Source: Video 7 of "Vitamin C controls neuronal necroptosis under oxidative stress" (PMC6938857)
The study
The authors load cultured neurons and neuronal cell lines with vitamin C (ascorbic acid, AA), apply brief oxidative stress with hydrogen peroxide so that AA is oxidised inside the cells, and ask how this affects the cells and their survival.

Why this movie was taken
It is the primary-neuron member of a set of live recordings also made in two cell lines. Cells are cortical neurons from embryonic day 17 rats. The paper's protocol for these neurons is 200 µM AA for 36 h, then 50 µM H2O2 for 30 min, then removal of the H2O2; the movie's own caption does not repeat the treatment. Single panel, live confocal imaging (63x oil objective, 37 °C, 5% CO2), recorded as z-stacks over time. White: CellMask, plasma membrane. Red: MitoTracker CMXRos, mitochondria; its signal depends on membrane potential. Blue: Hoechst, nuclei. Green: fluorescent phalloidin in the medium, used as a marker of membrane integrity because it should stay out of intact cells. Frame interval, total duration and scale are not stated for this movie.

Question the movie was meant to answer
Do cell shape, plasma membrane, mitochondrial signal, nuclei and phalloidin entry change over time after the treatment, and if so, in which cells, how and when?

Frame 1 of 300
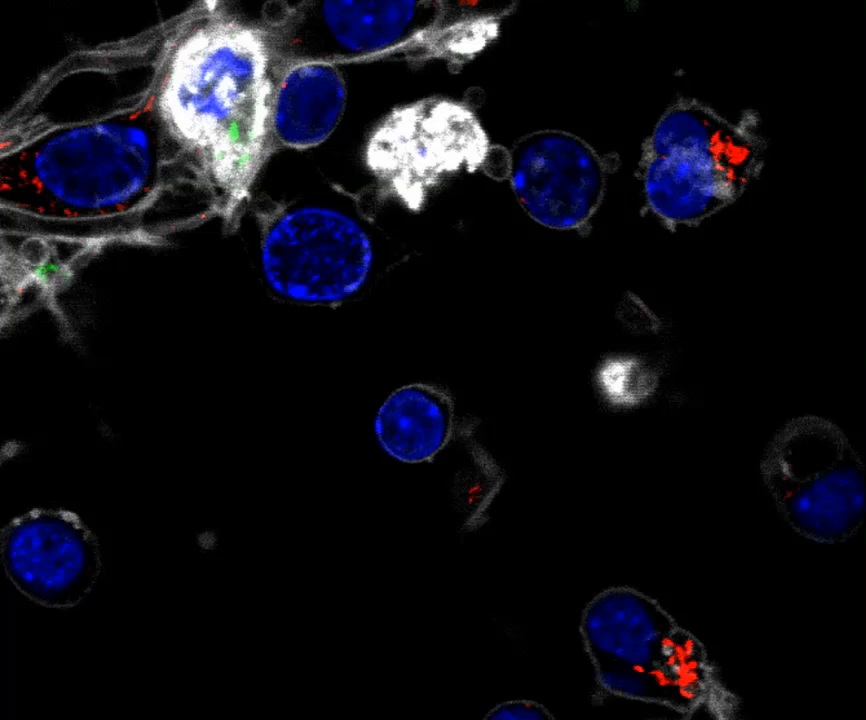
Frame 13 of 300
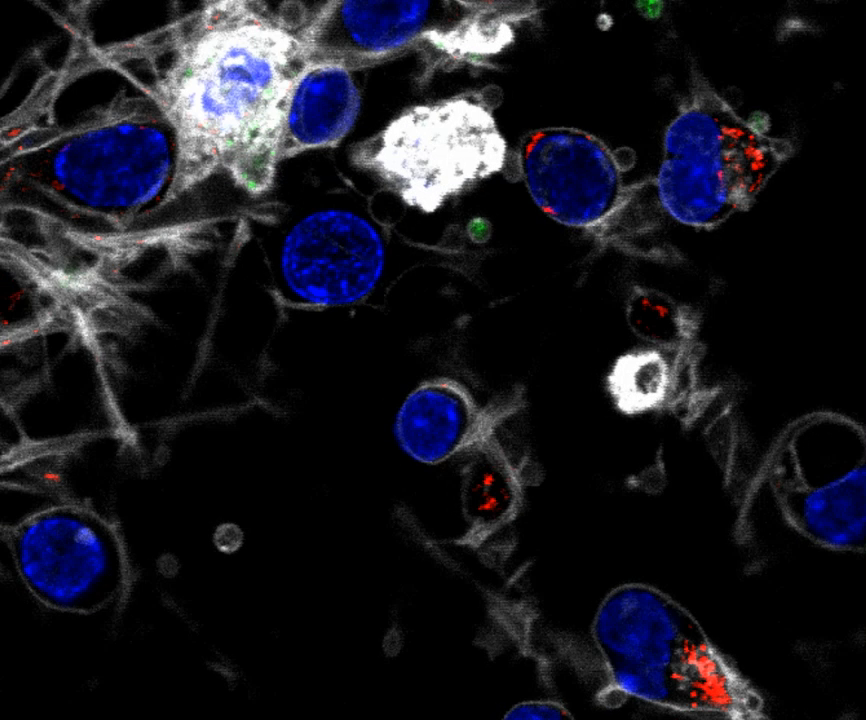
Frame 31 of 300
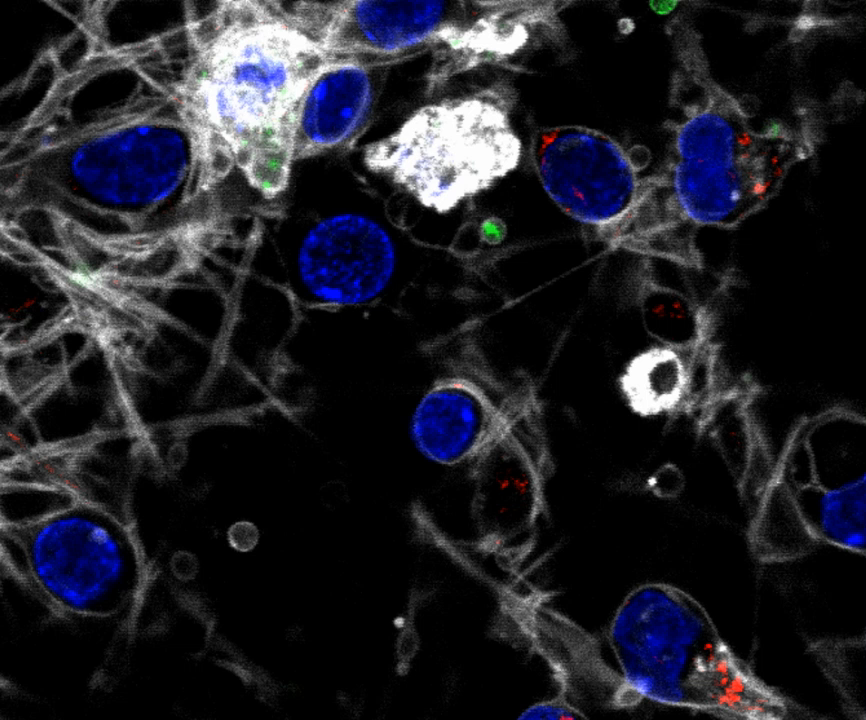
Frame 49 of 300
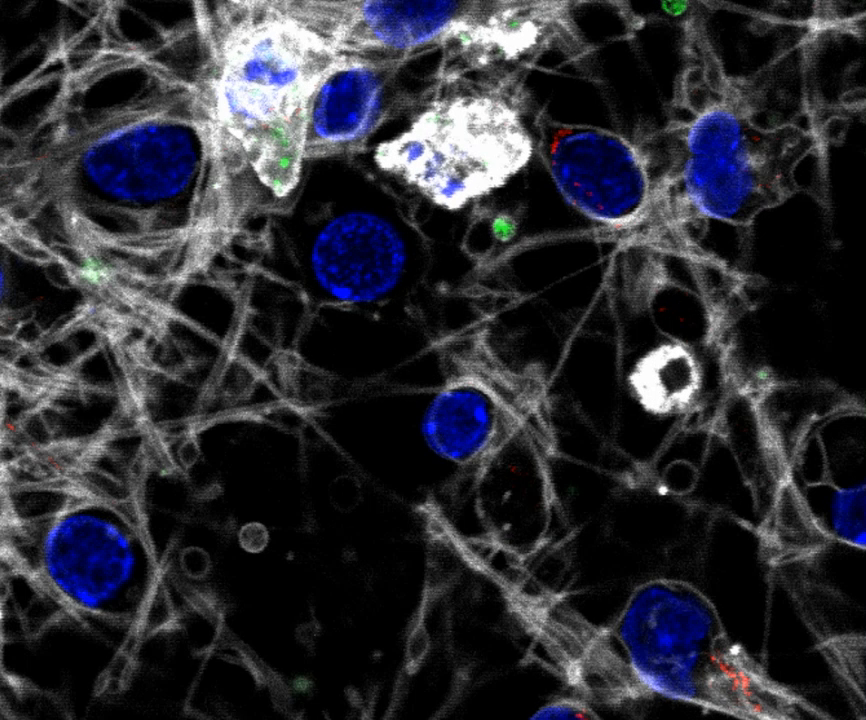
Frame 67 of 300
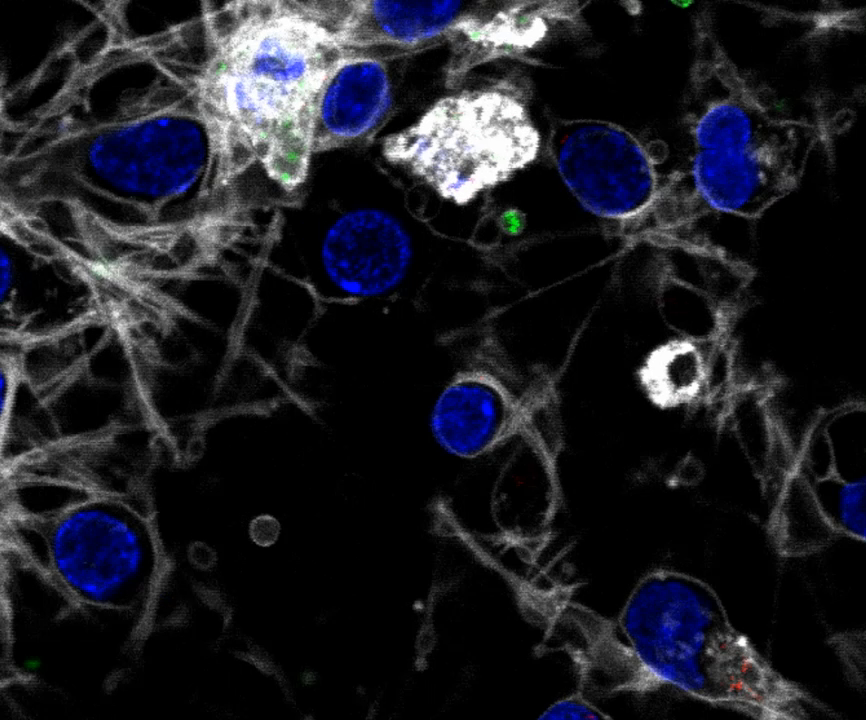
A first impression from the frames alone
Hoechst drains from a nucleus that also becomes smaller while the soma swells and still excludes phalloidin. Hoechst falls to a faint rim-weighted trace, its bright foci dissolve and the last basal focus fades after about 230, while the nearby small round neuron stays bright. In the equal-scale close-ups the nuclear profile also looks roughly a fifth narrower at 109 than at 1, although the section is then at about the same level. A smaller, dimmer nucleus fits chromatin decompaction poorly, since that should enlarge or preserve the nucleus, and is not pyknosis, which should brighten it. Inference: DNA degradation, dye displacement or dye efflux, occurring before detectable phalloidin entry. This corrects the earlier emphasis on decompaction.

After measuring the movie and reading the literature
Ballooning neuron's nucleus shrinks and loses DNA stain
In one of eight tracked neurons the cell body balloons while its nucleus looks narrower and loses over 80% of its DNA-dye signal in the imaged plane, with no entry of the large dye that marks membrane rupture; why the stain is lost is untested.

First, what cannot be claimed. The full event is seen in 1 of 8 tracked nuclei, in one movie. The tests that would give its cause (total dye over the z-stack, DNA breaks, a histone tag, a small impermeant dye, an untreated control) cannot be run on this single-plane movie, so the first reader's choice among DNA degradation, dye displacement and dye efflux stays open.

What is seen is solid for that one neuron. Its nucleus loses about 84% of its Hoechst mean and 90% of its section sum, its profile narrows by about a fifth, and the membrane below it moves outward, with no detectable phalloidin. The phalloidin measure does find entry in the lower-right cell from about frame 261.

Artefacts were checked. The movie is 50 time points, each held about six frames, with stage drift. Focus drift makes several other nuclei seem to shrink. A refocus at frames 267-273 separates the two: others regain up to 63% of area, and three return to within 2% of their frame-9 area, but the pale nucleus does not change. Uniform bleaching alone fails, because two nuclei keep their signal under the same light.

The counts narrow the story. Six of eight nuclei lose over 30% of signal, including two that do not balloon, so bleaching or general washout probably contributes. Strong loss occurs in three of eight. Measured membrane radius does not tie dimming to swelling beyond the pale cell, and the lower-right nucleus dims without shrinking. HN33.11 nuclei brighten then fade nearly together, and N2a nuclei mostly stay bright through phalloidin entry: no clear repeat in 2 of 2.

Hoechst was loaded briefly and washed out, so leakage of a small dye from a swelling cell is my leading explanation at about 45%, inferred. 'Nuclear shrinkage' should be read as a smaller profile, because constant-volume rounding would look the same. Foci fade in proportion and the outer rim is not enriched.

The source text says nuclear integrity is maintained and, where read, does not mention the fading. Fig. 5D shows this nucleus paler and smaller in a ballooned soma, though its DIC overlay fades less than the movie section. Opened papers report nuclear expansion in hypoxic neurons, normal or swollen necrotic nuclei and condensed nuclei with DNA degradation. Swelling with nuclear fading is textbook oncosis. What is new is a measured time course in one nucleus.

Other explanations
1. Photobleaching (about 20% as main cause, and likely a contributor to the 6-of-8 decline). For: repeated Hoechst-excited z-stacks; most nuclei decline; HN33.11 nuclei rise then fall in near synchrony. Against as sole cause: S holds 99 to 94 and mid rises under the same light while P loses 84%. Cell-specific bleaching by retained oxidants is not excluded.
2. Nuclear DNA degradation or karyolysis before rupture (about 15%). For: foci and haze fade in proportion; RIP3/AIF DNA degradation is described in ischaemic neurons. Against: that work shows condensed nuclei after days; no DNA-break or histone data here.
3. Active Hoechst efflux by multidrug transporters (about 10%). Hoechst is a known substrate (abstracts), but speeding up in neurons without MitoTracker signal is unlikely.
4. Focus or section change (about 5% for P's dimming). It explains most area change in LL, mid and BR. P ignores the refocus step, and the DIC overlay of Fig. 5D shows a pale nucleus in a ballooned soma at 250 min.
5. Chromatin decompaction (under 5%): the profile does not enlarge and the section sum falls 90%.
6. Constant-volume rounding (about 50% as the reason for the smaller profile; compatible with any of the above). It cannot explain the lower brightness.

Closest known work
Nearest opened: PMC6938857 itself; Fig. 5D shows the same nucleus fading in the ballooned cell, and the text reports ballooning and phalloidin order but not the fading. What is left as new is only the measurement: the size, time course and focus-controlled profile loss in one nucleus, with a count across 8.
PMC6170374 (opened): neuronal hypoxia/poor perfusion; early nuclear EXPANSION with an unstained centre on Hoechst. Same: early altered nuclear staining in injured neurons. Differs: nucleus enlarges; fixed tissue.
PMC3599614 (opened): time-lapse Hoechst in neurons; one application suffices for 6 h; necrotic nuclei normal or swollen with a permeable membrane. Differs: no dimming with swelling in the passages read.
PMC4932529 (opened): RIP3/AIF DNA degradation in ischaemic rat neurons with condensed DAPI. Differs: days later, fixed tissue, pyknosis.
PMC8184882 (abstract only): Hoechst signal rises with condensation.
PMC10657445 (abstract only): NINJ1, swelling-activated membrane permeabilisation including H2O2 necrosis.
PMC5381900 (abstract only): Hoechst efflux by ABCG2.
Established knowledge: karyolysis (nuclear fading) and swelling before large-molecule leakage are textbook features of oncosis.

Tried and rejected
A first tracker lost S and LL through wrong seeds; a check corrected it and earlier S numbers are discarded. BR and LL areas depend on focus and segmentation and are not evidence of shrinkage. Link of dimming to soma swelling across cells: tested by automatic membrane radius and not supported beyond P (R2 53 to 53, LL 51 to 45, UR 48 to 45, S 37 to 44 px; neighbours contaminate some sectors); R2's halo rests on eye only. P's all-round radius (64 to about 80 px) is contaminated too, so lower sectors were used. Selective loss of foci, outer-rim enrichment and phalloidin in P: tested, not found. Repeat in N2a and HN33.11: not found as a combined event; touching cells make segmentation there rough. No untreated Hoechst control was among the movies opened.

